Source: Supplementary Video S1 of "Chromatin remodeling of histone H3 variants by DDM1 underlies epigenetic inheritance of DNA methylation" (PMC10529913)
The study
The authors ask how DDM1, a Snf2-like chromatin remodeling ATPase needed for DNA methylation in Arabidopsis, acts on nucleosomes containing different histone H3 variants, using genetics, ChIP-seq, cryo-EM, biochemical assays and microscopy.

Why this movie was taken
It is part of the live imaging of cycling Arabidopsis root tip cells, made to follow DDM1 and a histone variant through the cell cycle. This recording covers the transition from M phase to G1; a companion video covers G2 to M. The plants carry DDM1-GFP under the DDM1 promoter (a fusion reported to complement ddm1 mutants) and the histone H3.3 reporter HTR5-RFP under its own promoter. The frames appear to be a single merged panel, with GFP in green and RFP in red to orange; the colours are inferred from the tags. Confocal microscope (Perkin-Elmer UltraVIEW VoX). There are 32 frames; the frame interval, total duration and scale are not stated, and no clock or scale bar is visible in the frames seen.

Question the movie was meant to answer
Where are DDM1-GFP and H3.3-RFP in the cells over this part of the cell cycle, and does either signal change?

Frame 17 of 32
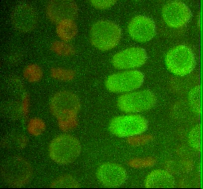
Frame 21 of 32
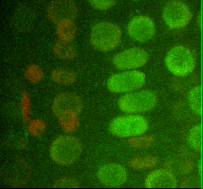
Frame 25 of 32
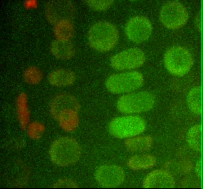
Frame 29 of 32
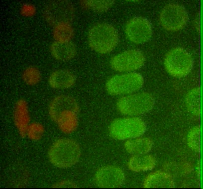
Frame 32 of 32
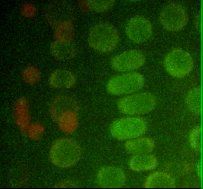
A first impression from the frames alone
H3.3 declines in daughter nuclei over the same period that DDM1 refills them. Seen: as the daughters swell and DDM1 rises, their HTR5-RFP fades more (about 45% in-plane from frames 14-16 to 32) than in a neighbouring H3.3-rich nucleus (about 25%), so they go from H3.3-dominated to DDM1-dominated. Known: DDM1 is a nucleosome remodeler, so it could plausibly favour turnover of one H3 variant. Inference: part of the excess loss could be H3.3 eviction or replacement once DDM1 re-enters. Dilution during swelling and focus drift are not excluded, and the early part of the fading overlaps decondensation before DDM1 is clearly back.

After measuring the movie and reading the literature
Histone fading is mostly swelling of daughter nuclei
After division the histone H3.3 signal faded faster in four of four daughter nuclei than in five neighbours, but most of the difference is accounted for by the daughters growing 1.4 to 1.9 times larger in the image, so the movie does not show that DDM1 removes the histone, although a small loss cannot be excluded.

When a plant cell leaves mitosis its packed chromosomes loosen and each daughter nucleus swells. The first reader noticed that H3.3 (HTR5-RFP) fades faster in daughters than in neighbours while DDM1-GFP returns, and asked whether DDM1 might be driving H3.3 out.

The decisive tests cannot be run here: there is no z-stack, no ddm1 or ATPase-dead plant, and no other histone as a dilution control. What follows concerns four daughters of two cells in one root.

The fading is real. In 4 of 4 daughters the mean falls to 0.41-0.48, against 0.61-1.00 in five non-dividing nuclei (p 0.008). Over the same frames 4 of 4 daughters grow 1.4-1.9 fold in area while controls stay constant. Integrated in-plane signal keeps 0.61-0.81 in daughters and 0.61-0.97 in controls. At frames 22-24, with DDM1 visibly back, three of four daughters hold 92-97%.

A threshold-free aperture agrees in direction but is less tidy. Daughters average 7-16 points below controls depending on background choice (p 0.07-0.18), and D1 and D3 are below four of five controls by segmentation. Thus swelling accounts for most of the excess fading, roughly 62-84%, and a remainder may be z growth, drift, noise or some real loss. Conservation is not proved.

Timing gives modest evidence against DDM1 as the main cause. In both daughters of the upper cell mean RFP falls by about a quarter between frames 10-12 and 14-16 with GFP flat. The aperture shows a 7-11% integrated loss there in three daughters, also before DDM1 is visible. Late daughters become rings around a dark centre, probably the nucleolus.

Video S2 repeats the thinning in its one in-focus daughter: mean 150 to 68, area up 1.7 fold, integral 77%, matching one neighbour. I first read this as a case without DDM1. Rechecking shows a faint GFP rise over the midzone, 2.7 to 6.6 levels, while the field bleaches, so it does not separate the causes.

The paper reports DDM1 recruitment in G1 and loss in mitosis, and its graphical abstract draws DDM1 on an H3.3 nucleosome in G1. Its support for H3.3 replacement is genetics and ChIP at heterochromatin, not bulk live loss. I found no quantification of these movies in the parts read. Post-mitotic decondensation with labelled H3 is known in human cells.

I conclude that the observation is confirmed, bulk eviction is not supported, and dilution is the likely main cause (about 85%, inferred). A loss of 10-20%, or exchange confined to heterochromatin, remains possible. Low interest.

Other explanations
1) DDM1-driven bulk H3.3 eviction as main cause: about 3%. For: coincident timing; the paper's graphical abstract draws DDM1 on an H3.3 nucleosome in G1; ddm1 gains H3.3 in heterochromatin. Against: integral mostly kept; 3 of 4 daughters at 92-97% by frames 22-24 when DDM1 is visibly back; early fall precedes DDM1.
2) Small DDM1-dependent loss added to dilution: about 5%. Not excluded by the 7-16 point deficit.
3) DDM1-independent H3.3 loss in early G1: about 7%. Same deficit; same limits.
4) Focus drift: contributes (new nuclei enter the plane; control r68 itself falls to 0.61), but cannot explain area growth in 4 of 4 daughters.
5) GFP bleed-through into red would oppose the fall.

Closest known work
Nearest: PMC10529913 (source; opened): same movies and the model of DDM1 remodelling H3.3; does not quantify daughter RFP. PMC10369972 (its preprint; passages opened): same sentences on imaging, no quantification found there. PMC2903487 (opened): human cells, photoactivated H3.1, bulk chromosome volume set soon after mitosis; same physical process, different organism and variant. PMC12112423 (review, opened): DDM1 evicts H3.3 from heterochromatin; argues H3.3-to-H3.1 reverse exchange may be unnecessary. PMC11405483 (opened): Arabidopsis root nuclear measurements in fixed tissue. PMC11239853, PMC3342937: search listing only. Left as new: only the measurement that swelling accounts for most of the fading in these four daughters; the principle is ordinary.

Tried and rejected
Video S2 as a DDM1-free control: withdrawn, as GFP starts to return in the in-focus daughter and bleaching leaves it barely visible. Threshold 0.5 for late D1 and D2: masks break on rings. A check's r36_127 track jumped to an invading nucleus and was redone. Fixed boxes for b66_147 and r35_73 contaminated; the clean-looking D2 and D4 boxes fell about 11,600 to 7,800 and 13,600 to 11,500. Central-line profiles fall more but miss sideways growth and cross the dark centre. Saturation: no red pixels at 255 in frames 1, 11, 32 by printed fraction; green 2.7% at frame 1.

